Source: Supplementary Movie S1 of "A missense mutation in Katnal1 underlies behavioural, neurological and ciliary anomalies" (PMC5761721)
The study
The authors examine a mouse line carrying a point mutation in Katnal1, which encodes a microtubule severing enzyme, and compare homozygous mutants with wild-type animals in behaviour, brain anatomy, neurons and the motile cilia that line the brain ventricles.

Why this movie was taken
It is the wild-type example for the cilia analysis; a separate movie shows the mutant. Brains were taken from postnatal day 2 mice and cut into 250 µm vibratome sections through the floor of the lateral and third ventricles. The movie shows motile cilia of the ependymal lining of the lateral ventricle in one such wild-type section. It is a single greyscale panel; no fluorescent marker or dye is mentioned. The file has 155 frames of 416 by 148 pixels. The frames carry no clock or scale bar, and the frame interval, playback speed and pixel size are not given in the text available.

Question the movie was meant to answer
How do the ependymal cilia of a wild-type brain slice move, in beat frequency and beat pattern?

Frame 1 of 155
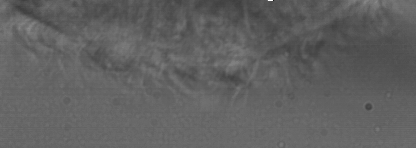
The lining of the lateral ventricle is a sheet of ependymal cells whose motile cilia reach into the fluid-filled cavity, and in this slice the tissue edge borders open medium. Contrast here comes from refraction alone, so cilia show up as faint, thin, curved lines extending from the tissue margin, clearest along the central bulge and on its sloping flank. They appear in tufts rather than an even fringe. That would suit postnatal day 2, because mouse ependymal cells are known to be still acquiring their multiple cilia in the first days after birth, though slice angle and focus could also leave gaps.

In motile cilia generally, dynein arms burn ATP to slide the microtubule doublets of a 9+2 axoneme, and restraint of that sliding turns it into bending. A fast effective stroke and a more curved recovery stroke push cerebrospinal fluid along the wall. KATNAL1 severs microtubules, so the study asks whether losing its normal function alters beat rate or waveform; this wild-type slice sets the reference.

The cilia are caught at differing angles and curvatures, as expected if they are at different beat phases, but a single frame cannot prove beating. Small round particles in the medium, probably cell debris, may later report flow.

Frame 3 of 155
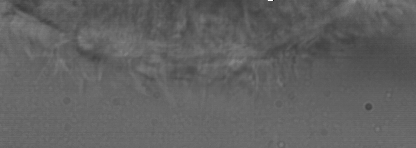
The ependymal cilia are beating: along the whole margin the tufts take up new postures from one frame to the next, while the tissue behind them keeps its texture and position, so this is not drift of the slice. On the central bulge, the long cilia that were swept into a curve give way to straighter ones, and those beside it that leaned obliquely are replaced by more upright ones. Light and dark patches along the sloping flank also shift, probably because dense tufts bend through the light path rather than because cell bodies move.

Such large changes within one frame suggest that dynein-driven bending covers much of a stroke between samples. I therefore cannot yet follow one cilium through its effective and recovery strokes, or assign a beat direction or frequency. Tufts differ in posture, but whether they are coordinated is unresolved.

Contrary to my earlier hope, the round particles have stayed put, so they are probably stuck to a surface or lie in the optics and report no flow here.

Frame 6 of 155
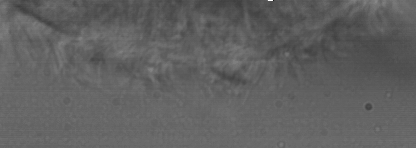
The ependymal cilia keep beating along the whole margin, and neighbouring tufts are in different parts of their cycle. On the flank to one side of the bulge, cilia that looked short and scattered now stand out as long, straight, nearly parallel shafts. Over the same interval the long cilia on the bulge have lost their clear outline, and a dark oblique streak has appeared at its edge. That streak is probably a tuft whose cilia have bent together and overlap in the light path, since it forms within a single frame while the tissue behind stays fixed.

Cilia grouped in one tuft share similar angles, which suggests local coordination, as expected if they sit on one cell or are coupled through the surrounding fluid. Dark bands appear at successive positions along the edge, but at this sampling I cannot tell a travelling metachronal wave from separate tufts bending in turn. Stroke direction and frequency remain unresolved.

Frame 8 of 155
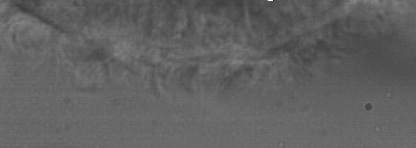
The ependymal cilia on the bulge now show a sequence that looks like part of one stroke. The dark tuft at its edge, oblique two frames ago, next lies almost flat along the ventricular surface, then tilts the opposite way and loosens into separate curved shafts. The simplest reading is a bundle of cilia swinging together and then fanning out, although overlap between different cilia could mimic this, and sparse sampling could disguise its true direction. If it is one tuft, my earlier view that successive postures could not be linked was too strict.

Cilia beside it go from leaning along the margin to standing more upright and curved, so adjacent tufts remain out of phase. On the flank opposite the fixed dark particle, the straight, parallel shafts have given way to a strongly rounded loop. Such deep bending is typical of recovery strokes, in which cilia fold to reduce drag, but stroke direction and frequency remain unresolved.

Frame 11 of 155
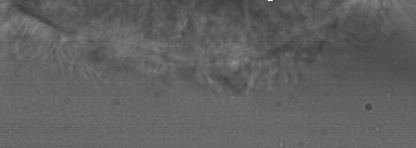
The ependymal cilia keep cycling between extended and bent shapes, and the side of the bulge nearer the previously looped flank shows this best. There, upright curved shafts are replaced by long, nearly straight ones slanting toward the middle of the bulge. One frame later a sharply angled shaft stands out, and then the outlines blur as the cilia fold or leave focus. Extended shafts suit an effective stroke and angled ones a recovery stroke, but I cannot be sure these are the same cilia.

When those shafts are extended, cilia on the opposite side of the bulge slant toward them, while the next tuft along stands upright. Neighbouring tufts therefore differ in phase, orientation or both, perhaps because ependymal cell polarity is still being refined at this age.

A dark band again lies along the surface for a single frame, but on the side of the bulge nearer the looped flank, not where the flat tuft lay before frame 8. It is therefore more likely a neighbouring tuft reaching the same low posture at a different time than the first tuft returning, and no period can be read from it. The looped cilia have given way to fine slanted shafts.

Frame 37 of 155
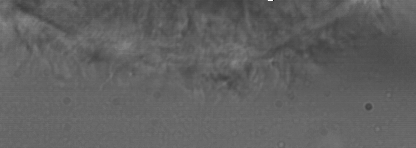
The ependymal cilia are still beating along the whole margin with no sign of slowing or stopping, so the slice stays viable and its dyneins still have ATP. A recurring posture now suggests rhythm: on the bulge, a bundled tuft leans obliquely at one shoulder, then lies nearly flat along the surface, and then a dark overlap forms nearer the middle of the bulge. A similar order returns about four frames later, though the second pass is less clean. Because the overlap moves to a neighbouring stretch of wall, this is at least as likely to be adjacent tufts bending in turn as one tuft's stroke. The camera may undersample the beat, so four frames is only an apparent period and its direction could be an illusion.

The fixed particles still say nothing about flow, but free bodies now do. From frame 18 a dark speck travels from the opposite flank toward the bulge, and another moves along the far flank, away from the bulge, and leaves the field around frame 31. None is seen going the other way. Their shared direction suits cilia-driven flow, although a drift of the whole bath would look the same.

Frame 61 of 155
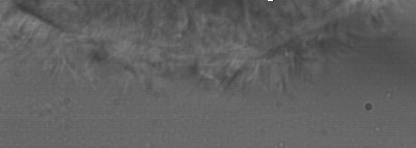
The ependymal cilia are still beating over their full reach along the margin, so the wild-type lining has kept its motility, with no lasting change in the tissue. The flank opposite the dark fixed particle now shows the clearest stroke-like order. Straight, parallel shafts lean away from the bulge, then stand more upright and curve, then bundle and lean toward the bulge. Shafts lying close to the surface follow, and the first posture returns about six frames after it began. The swing toward the bulge could be the effective stroke, with the low posture part of recovery, but undersampling could reverse the apparent order.

Free bodies in the medium offer independent support: a small speck and a large pale sphere, probably a detached cell, both drift from that flank toward the bulge. This strengthens the case for cilia-driven flow, though bath movement remains possible. Because this flank suggests six frames and the bulge suggested four, my earlier apparent period should not be applied to the whole lining.

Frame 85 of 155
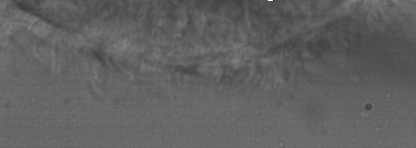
The ependymal cilia are still beating along the whole lining, with no lasting change in the tissue behind them. On the flank opposite the fixed dark particle, shafts sweep together toward the bulge, pass through hooked and more upright shapes, and sweep toward it again about six frames later. This supports the earlier order there, although which part is the effective stroke is still a guess. On the bulge, a rounded, bundled loop returns after about five frames, so my four-frame estimate was not a fixed rhythm. Tufts on the two regions probably beat at different rates, because one shared rate seen by one camera should give one apparent rhythm. Undersampling still hides how large the difference is.

The large sphere seen on the opposite flank darkens and blurs as it changes focus, skirts the bulge at the edge of the field, and continues toward the far flank, where it turns in toward the wall. It is most likely one detached cell carried past the whole bulge in the direction of the earlier drifters. The inward path could reflect fluid drawn toward beating cilia, but bath circulation following the tissue contour remains possible.

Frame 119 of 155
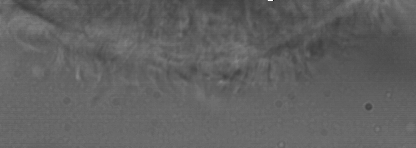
The ependymal cilia are still beating along the whole margin. The slice jolts slightly sideways for a frame or two near frames 100 and 104, then settles back, and the cilia beat on regardless. The bulge now gives its most convincing rhythm. A bundled tuft lies flat along the surface, then oblique bundles stand out at the bulge's shoulder, then a dense overlap forms toward the tips. Each posture returns about five frames later, although the last flat posture is less clean. This supports the five-frame estimate over my earlier four. It probably reflects many axonemes bending together in repeated strokes, but with possible undersampling it remains an apparent period.

Several free bodies, probably debris or detached cells, travel the same way: toward the bulge, past it, and on beyond the fixed dark particle. Their shared direction suggests sustained flow, as coordinated cilia would produce. However, bodies well away from the wall drift too, so a current in the bath could contribute.

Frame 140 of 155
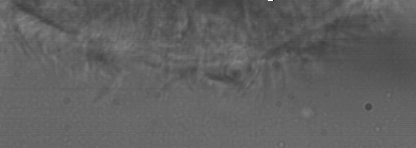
The wild-type ependymal cilia continue to beat along the whole margin, and the tissue behind them is unchanged, so beating is sustained. On the bulge, a dense bundle lies low along the surface and returns twice at five-frame spacing, though its slant differs each time. This supports the apparent five-frame rhythm without making it a true frequency. On the flank opposite the fixed dark particle, long, straight shafts lean together toward the bulge, then give way within a frame to shorter, more upright ones. That extended posture points downstream, so it probably belongs to the effective stroke.

A pale sphere, probably a detached cell, gives the clearest flow trace so far. It drifts past the bulge in the usual direction, then turns in toward the far flank. Fluid drawn toward beating cilia would explain this curved path better than a uniform bath current. However, the wall recedes there, so bath flow following the tissue contour could also bend it inward.

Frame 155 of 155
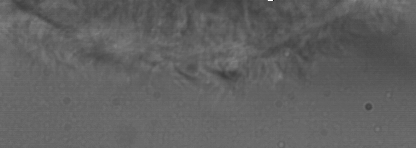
The wild-type ependymal cilia beat to the end of the movie, and the bulge keeps its apparent five-frame rhythm. A dense bundle lies low along the surface now, as it did five, ten and fifteen frames ago. One frame after the two middle passes the overlap breaks into more oblique bundles, so the order repeats as well as the posture. The flank opposite the fixed dark particle returns to its lean toward the bulge about every six frames, and over the movie the far flank has a shorter apparent rhythm of about 3.4 frames. One common rate would give one apparent rhythm, so these regions beat at different rates, though undersampling hides the true ratio.

Transport continues too. A dark round body, probably a detached cell, drifts toward the bulge while blurring out of focus, and speeds up by about a third on the way. The pale sphere, which had slowed after the bulge, regains its earlier speed as it moves along the far flank, then fades. Such changes could come from local ciliary pumping, or from bath flow squeezing past the bulge, so speed alone does not separate them.

Without a frame interval, no true beat frequency follows, and the full waveform remains unresolved.

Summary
The ependymal cells of this wild-type ventricular wall carry tufts of motile cilia that beat from the first frames to frame 155. In motile cilia generally, dynein slides axonemal microtubules and restraint of that sliding produces bending. Here, shafts alternate between straight and hooked or looped shapes, as on the flank opposite the fixed dark particle between frames 6 and 8. The slice itself shifts only slightly, apart from brief jolts near frames 100 and 104, so cilia rather than slice drift cause the change.

On the bulge, a bundle lies low, breaks into oblique shafts and forms an overlap nearer the tips, recurring every five frames (clearest at frames 109–119 and 130–155). The flank opposite the fixed dark particle repeats over about six frames (near 61, 85 and 155), with a slower rhythm of nearly ten frames in the part nearer the bulge. The far flank, on the particle's side, repeats over about 3.4 frames. Free bodies, clear from frame 18, all drift one way along the wall, from the opposite flank past the bulge to the far flank, probably carried at least partly by ciliary flow.

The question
The movie answers this partly. It shows clearly that wild-type ependymal cilia beat continuously, in locally grouped tufts at different phases (frames 1–11, with continued beating at 37, 119 and 155). The pattern looks like a sweep with extended shafts followed by a bent, low return (6–8, 61, 85, 140), but I could not follow one cilium through a whole stroke, so effective and recovery strokes are inferred. Apparent periods are five frames on the bulge, about six on one flank and 3.4 on the other. Without a frame interval these give no frequency in hertz, and undersampling may distort them. Comparison with the mutant needs its own movie.

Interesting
First, neighbouring regions keep different apparent rhythms, 3.4, five and six frames, in both halves of the movie. One common rate sampled by one camera could not produce this, so I am fairly confident that beat rates differ, but not by how much, because the true rates may be undersampled. Cells may differ in maturity at this age. In adult ventricles, ciliary motion is coordinated within domains of cells but not between them (PMC11870595). Faster imaging with per-tuft spectral analysis, repeated at older ages, would test this.

Second, free bodies share a direction, and both the large sphere (frames 56–94) and the later pale sphere (124–150) curve in toward the far flank after passing the bulge. The later sphere slows after the bulge and then regains its speed. Cilia may draw fluid toward the wall. Shared drift is certain, its cause less so, since bath flow could follow the tissue contour and change speed around the bulge. Tracer beads at several distances, before and after dynein inhibition, would separate these.

Third, tufts on opposite sides of the bulge slant toward each other in frame 9. This could mean incomplete alignment of cell polarity, or only a phase difference or the curved surface; confidence is low. Tracking stroke direction, then staining basal bodies and their feet in the same cells, would distinguish them.

